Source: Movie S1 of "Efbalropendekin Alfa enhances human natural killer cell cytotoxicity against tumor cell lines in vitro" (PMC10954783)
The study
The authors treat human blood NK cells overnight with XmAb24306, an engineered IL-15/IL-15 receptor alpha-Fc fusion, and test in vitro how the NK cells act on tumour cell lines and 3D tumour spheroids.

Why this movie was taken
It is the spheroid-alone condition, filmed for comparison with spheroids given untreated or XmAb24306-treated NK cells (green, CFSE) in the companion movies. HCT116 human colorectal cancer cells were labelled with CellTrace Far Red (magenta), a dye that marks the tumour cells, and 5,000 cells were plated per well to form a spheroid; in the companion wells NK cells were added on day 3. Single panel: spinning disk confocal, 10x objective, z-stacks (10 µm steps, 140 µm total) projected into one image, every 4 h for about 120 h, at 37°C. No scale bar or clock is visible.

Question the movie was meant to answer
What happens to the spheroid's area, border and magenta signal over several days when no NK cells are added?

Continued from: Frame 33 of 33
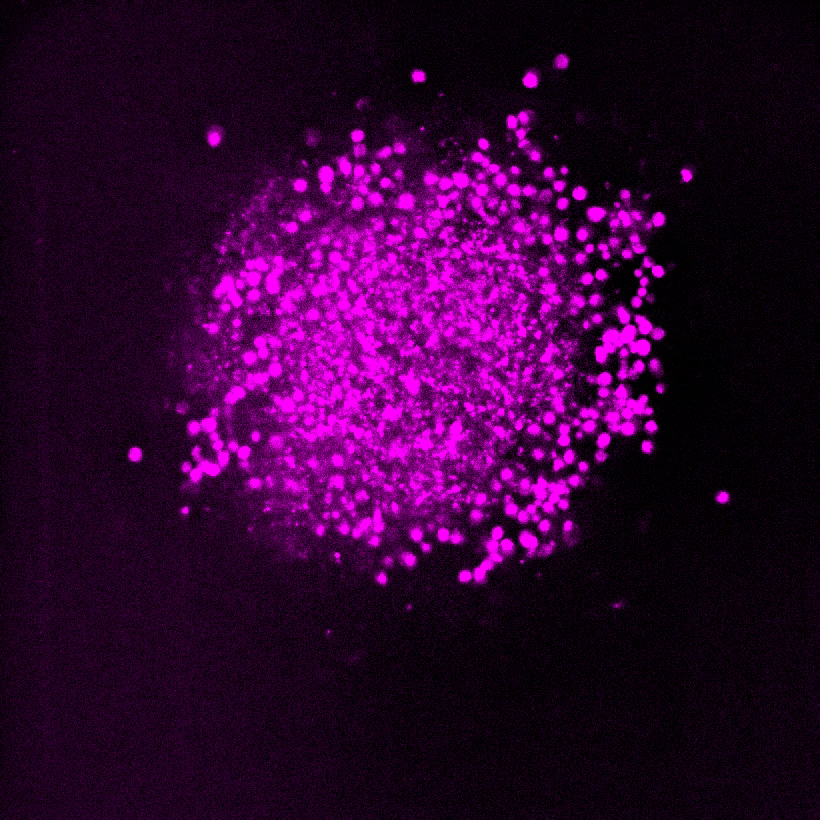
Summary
HCT116 cells form a cohesive spheroid that, without NK cells, stays together for about 128 h while its tissue becomes sharply different from centre to edge. At 0 h one continuous, labelled mass fills a well-defined border. By 28 h the outer tissue has lost about two thirds of its CellTrace while the centre stays bright, and by 60 h it is close to background. Halving roughly every 19 h matches HCT116 doubling, 19 h in monolayer and about 22 h in modelled spheroids [PMC6218095], so better-fed outer cells diluting the dye fits. The rim's drop of about a quarter in the first 4 h is too fast for division, so bleaching, cell death or a change in imaged depth also contributes.

Strongly labelled round cells, probably poorly divided and weakly attached, become a crescent around the core by about 44 h, nearly encircle it by 60 h, and regroup until the end. The mass rocks rather than spins steadily: it reverses repeatedly from about 36 h, swings about 20 degrees one way from 52 to 68 h, then turns about 40 degrees back by 116 h and stalls. From about 84 h the core becomes clearly grainier and less saturated, showing that its signal also declines.

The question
The movie answers this partly. The border stays closed and the area constant within about 2% at 28 h (frames 1–8) and about 6% at 44 h (frame 12). From frame 16 the tissue edge is too faint to trace reliably, so neither later growth nor shrinkage can be measured. CellTrace clearly falls, first at the periphery and then in the core (frames 1, 8, 16, 26 and 33). The area above a fixed signal level halves by 60 h, before any tissue loss is visible, then stays nearly constant to 128 h, so it does not report spheroid area. In one companion well with NK cells (Video_3) the same measure falls to about 14% by frame 20 and below 3% by frame 24. Halving of signal area alone therefore cannot count as NK killing; near-complete loss goes beyond this baseline. Outlying cells keep their distances across the mass, with no general inward collapse.

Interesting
1. CellTrace persists longest in the core, which could mark slow-cycling or hypoxic cells, or dead cells retaining dye. In other HCT116 spheroids S-phase cells concentrate toward the periphery by day 4 [PMC6218095]. Yet area here stays constant while the rim dims, so if dilution is the cause, new cells must be lost, packed in depth or moved inward. EdU, pimonidazole and cleaved caspase-3 staining of sections would separate these, and a non-diluting nuclear reporter would show true area.

2. Round, label-retaining cells form a loose coat whose clusters open gaps and rejoin (frames 18–33). They may be extruded, dying or poorly adhesive cells. Round cells left outside HCT116 spheroids elsewhere had lost P-cadherin [PMC5773514], a candidate here. I am fairly sure of the reversible rearrangement but not of their viability. A death dye, P-cadherin staining and regrowth of gently washed-off cells would test this.

3. The spheroid turns while one outlying cell stays fixed (frames 22–33), so relative movement is almost certain. Its cause is not: traction by rim cells would make it active, while medium flow or settling would make it passive, which the repeated reversals favour. Tracer beads, myosin inhibition and fixed spheroids would distinguish them.

